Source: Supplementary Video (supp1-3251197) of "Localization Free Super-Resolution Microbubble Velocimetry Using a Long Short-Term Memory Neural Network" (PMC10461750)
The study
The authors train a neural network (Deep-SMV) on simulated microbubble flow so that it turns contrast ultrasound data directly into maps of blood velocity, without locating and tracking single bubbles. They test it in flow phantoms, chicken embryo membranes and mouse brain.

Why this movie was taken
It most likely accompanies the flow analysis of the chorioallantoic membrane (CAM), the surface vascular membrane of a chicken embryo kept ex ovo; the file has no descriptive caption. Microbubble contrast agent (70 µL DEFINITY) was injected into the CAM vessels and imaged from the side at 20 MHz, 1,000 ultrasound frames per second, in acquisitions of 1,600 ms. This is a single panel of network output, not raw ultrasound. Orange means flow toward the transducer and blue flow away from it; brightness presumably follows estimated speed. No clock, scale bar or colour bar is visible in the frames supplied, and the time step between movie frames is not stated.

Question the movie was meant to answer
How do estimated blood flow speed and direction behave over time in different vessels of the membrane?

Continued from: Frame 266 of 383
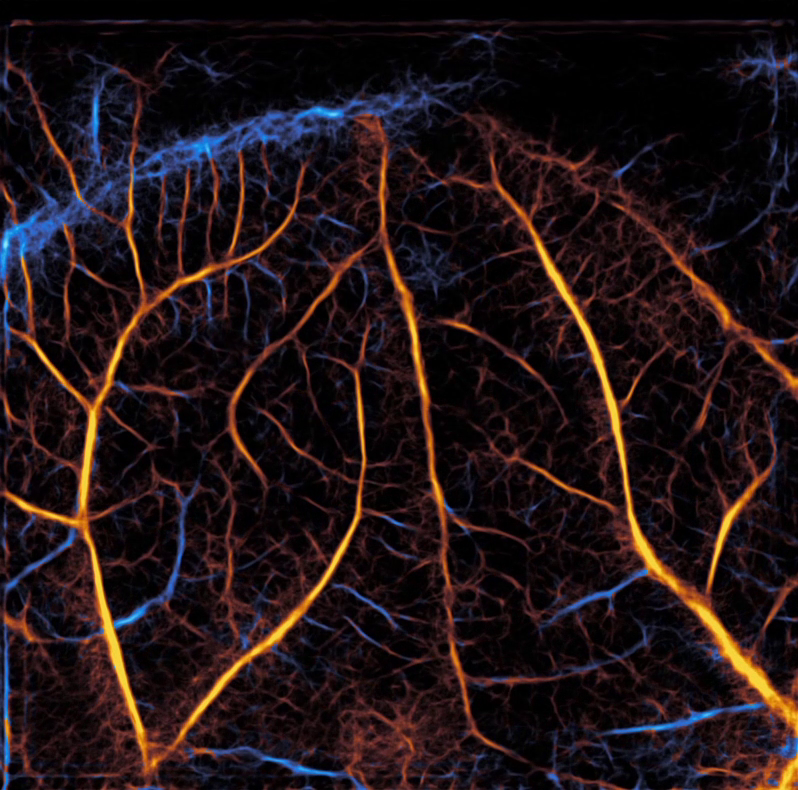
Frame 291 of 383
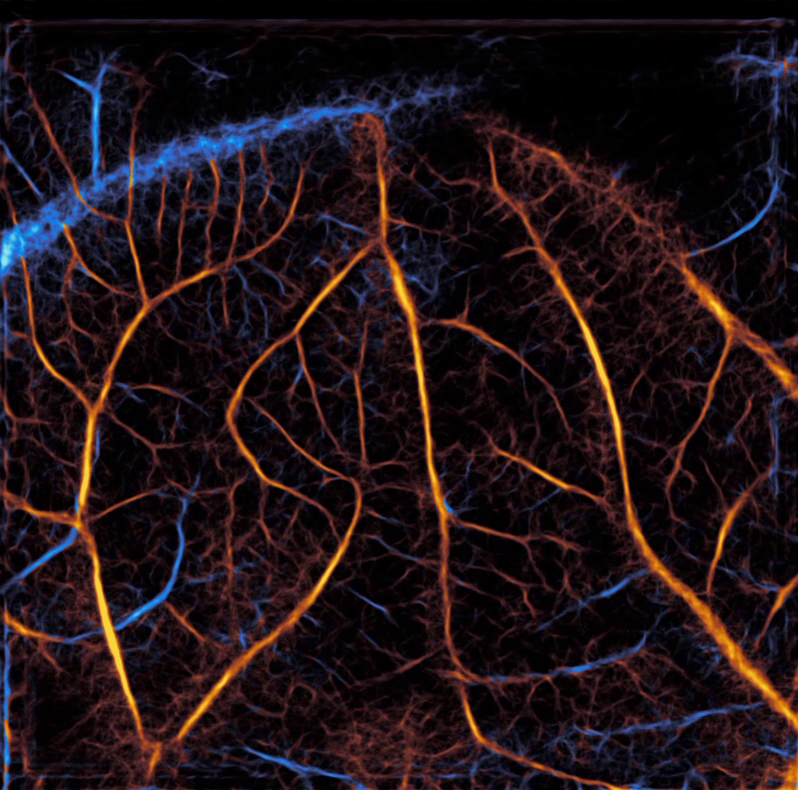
The heartbeat's fast phase now spreads through the central tree while the flanking trees pass their peak and slow. Speed rises further in the central trunk by about frames 274 to 279. The side branch strengthens from its origin through its bend by about frames 274 to 291, when the trunk's foot and the curving vessel there also become continuous. The arch's left limb and the side branch of its right limb strengthen too, so the arch belongs to the central tree's rhythm.

The flanking trees lose speed first in their narrow upper parts, and the lower-middle trunk's thin upstream stretch fades most. A neighbouring vessel starting near the side branch's bend strengthens and meets that trunk, so it is probably one of its side vessels, though it could be a vessel of the central tree crossing over it; the projection cannot tell.

The curved vessel beside the left trunk now runs visibly past it on both sides, supporting a crossing rather than a junction and its place in the central tree.

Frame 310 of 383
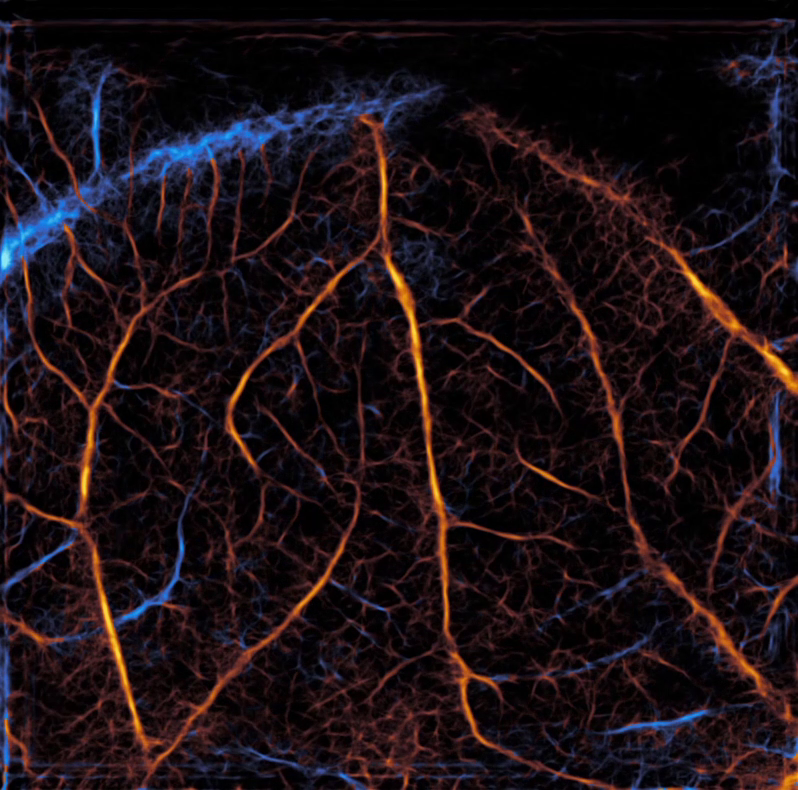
The flanking trees run down towards another trough while the central tree holds its fast phase, repeating the mismatch seen near frames 118 and 202. The right trunk slows progressively: its narrow upper end is breaking up by frame 310, and its wide lower part has weakened too. The lower-middle trunk also slows, whereas the left trunk loses speed mainly in its narrow upper part, and its wide stem stays fast.

In the central tree, fast flow has moved outward: the trunk's lower half strengthens, its foot and its small branch toward the right trunk peak near frame 300 and then ease, and the side branch stays fast at its bend but fades beyond it. The arch keeps most of its speed in both limbs, so it does not simply empty as the pulse moves on.

The vessel running from near the side branch's bend fades together with the lower-middle trunk, favouring one of its side vessels over a crossing vessel. The short vessel beside the right trunk also fades with that trunk, as expected of a side vessel.

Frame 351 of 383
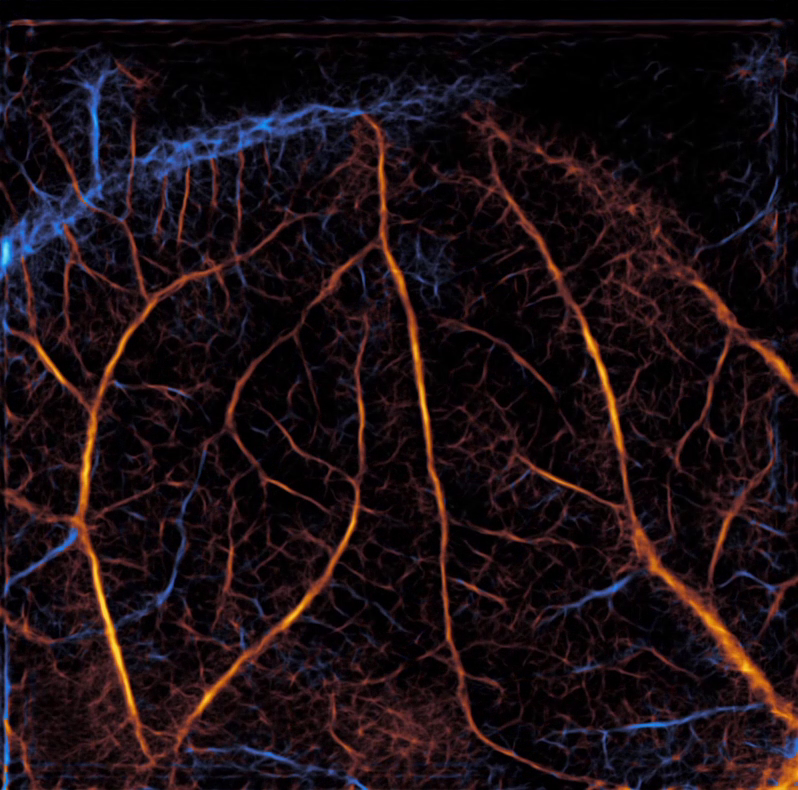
The heartbeat completes another exchange: the flanking trees bottom out near frames 331 to 341, then surge sharply as the central tree runs down. The right trunk begins to recover by frame 344 and is about halfway back along its whole length by frame 351. The left and lower-middle trunks surge with it. The upper central trunk holds speed until about frame 337, then slows; its lower half eases earlier, and its side branch and the arch limbs also weaken.

The short vessel beside the right trunk fades and recovers with it, so it belongs to that tree. The flanking trees' steep upstroke, followed by slow decay and leading the central tree's smaller and more gradual recovery, again looks arterial. In other work on this membrane, arterial walls moved markedly with each beat while venous walls barely moved (PMC4696805), so the tree with the larger swing is the likelier artery.

Flanking upstrokes near frames 147, 248 and 352 suggest roughly 140 beats per minute on the same timing assumption.

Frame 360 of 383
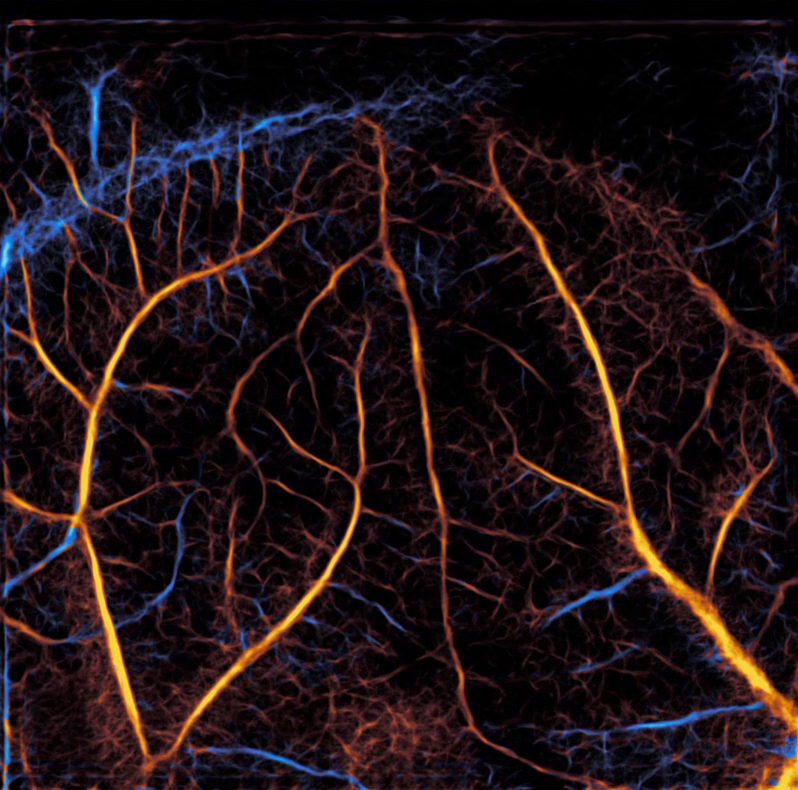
The pulse reaches its fast phase throughout the flanking trees while the central trunk slows to its trough. The right trunk is fast along its length by about frames 354 to 358, with its side vessels strengthening over the same frames. The left and lower-middle trunks also gain speed, and some thin vessels between the left trunk and the arch are the last to sharpen, perhaps because they cross the network's detection limit later. Meanwhile the central trunk slows further, most in its lower half, and the arch stays near its low point, but the side branch is already regaining a little speed.

If the transducer lies beyond the arch, as the usual display convention suggests, the trunks' flow runs from the flanking trees' wide ends toward their tips and from the central tree into the arch. The right trunk's side vessels, whichever their sign, would then all carry blood away from it, as branches of an artery should, while the central trunk's side vessels would all carry blood toward it, as tributaries of a vein should. The steep flanking upstroke fits the same reading, with the arch collecting a delayed but still pulsatile venous return.

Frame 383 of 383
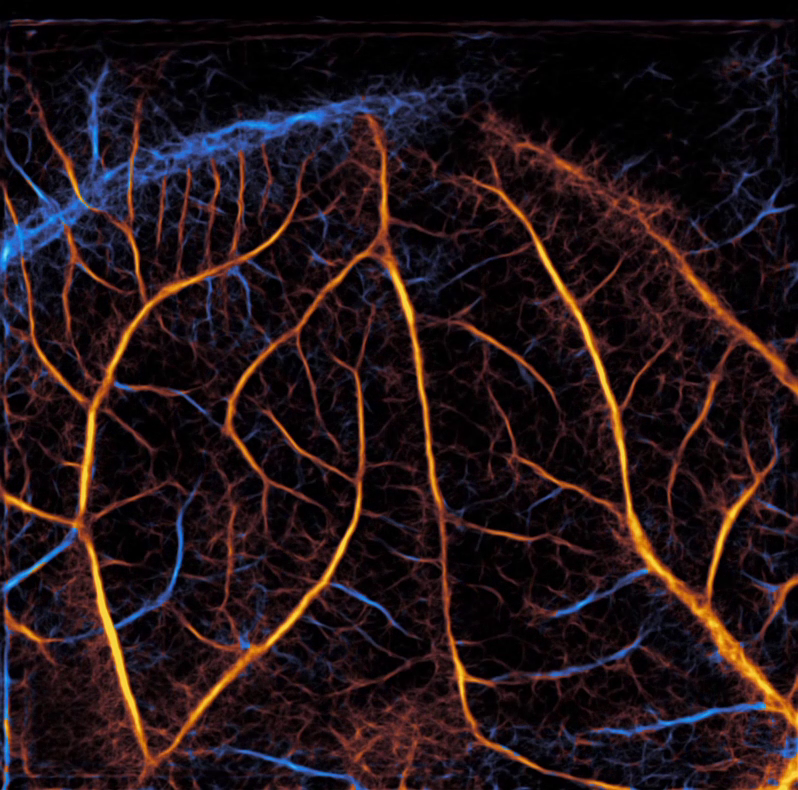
The heartbeat's fast phase passes into the central tree while the flanking trees are at or just past their peak. The central trunk regains speed from about frames 361 to 368, its side branch follows through the bend by frames 371 to 375, and the trunk's lower half and foot strengthen by frame 383. Both arch limbs accelerate too, while the right trunk begins to ease after about frame 375 and the left stays fast.

Blood probably runs toward the arch in the central tree. Across the movie, fine texture inside the vessels tends to drift toward the arch side where flow is toward the transducer, and the opposite way where it is not. The drift is weak in many vessels and the lower-middle trunk disagrees. Most of the comb of small vessels beneath the arch pulses with the left trunk, whose curved upper branch it meets, so these are probably arterioles rather than venules; one follows the arch's rhythm.

The heartbeat produces four flanking upstrokes about 103 frames apart, near 140 per minute on the same timing assumption, and trunk flow varies strongly without reversing. The most consistent reading is flanking arteries leading pulsatile central veins by about a fifth of a beat, though the transducer side remains unstated.

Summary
The chick's heart drives blood through two interlacing vascular trees, with capillary exchange presumably between them. Flanking trunks lie either side of a central tree that joins a large arch. If the transducer lies beyond the arch, flow runs from the flanking trunks' wide ends toward their tips, and from the central tree into the arch, so flanking arteries and central veins are most likely. Three things support this without settling it: the right trunk's side vessels would then all lead away from it and the central trunk's all toward it; the flanking pulse is larger, steeper and earlier; and fine texture inside most vessels drifts the expected way.

Both trees pulse on one cycle of about 103 frames, or about 140 beats per minute if the movie evenly spans one 1,600 ms acquisition. The right flanking trunk, slow near frames 15, 127 to 131, 225 to 233 and 340, passes halfway up its steep rise near frames 42, 147, 248 and 352, together with the left and lower-middle trunks. The central trunk recovers roughly 15 to 20 frames later, near frames 64, 166, 261 and 369, and stays fast as the flanking trees fade, for example at frame 94. Trunk flow never visibly reverses.

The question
Partly answered. Flow speed rises and falls rhythmically in both trees, over three full cycles and part of a fourth, while direction in each trunk stays fixed. The flanking trunks swing more deeply and rise more steeply than they fall, as frames 118, 144, 225 to 249 and 337 to 351 show; their fastest flow reaches the brightest shade displayed, so the true peaks may be higher. The central tree follows with a delay, a smaller swing and a more gradual rise, as at frames 152 to 202 and 266 to 310. Side vessels mostly follow their parent trunk, and opposite signs within a tree reflect vessel angle, not reversal. Absolute speeds, exact frequency and certain vessel identity remain open without a scale, clock or stated transducer side. Flow in the fine mesh cannot be separated from reconstruction noise.

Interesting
First, the probable veins pulse, about a fifth of a beat after the arteries. Arterial pressure may pass through a low-resistance capillary plexus or the shared tissue, or the atrium may modulate venous return. In human umbilical cords, modelling and Doppler found small venous oscillations, which the model attributes to arterial pulses transmitted with a phase shift (PMC13607996). I am confident of the pulsation and moderately of vein identity. Oxygen-saturation imaging would identify the vessels, and a simultaneous electrocardiogram would time the pulse against atrial and ventricular contraction.

Second, the flanking upstroke appears almost at once along each trunk, within a few frames from wide end to thin end, whereas the central tree rises and falls unevenly, with no repeatable order from arch to tips or back. A fast arterial pressure wave would explain the first, and uneven bubble supply or several tributaries arriving at different times the second. Raw Doppler at several points, with the heart paced at different rates, would test it.

Third, a comb of small parallel vessels spans the gap between the left trunk's curved upper branch and the arch, clear at frames 291 and 383. Most pulse with the left trunk, so they are probably arterioles leaving it, but one keeps the arch's rhythm and could be a venule. Three-dimensional optical imaging with tracked bubbles would show whether they join the arch or cross it.

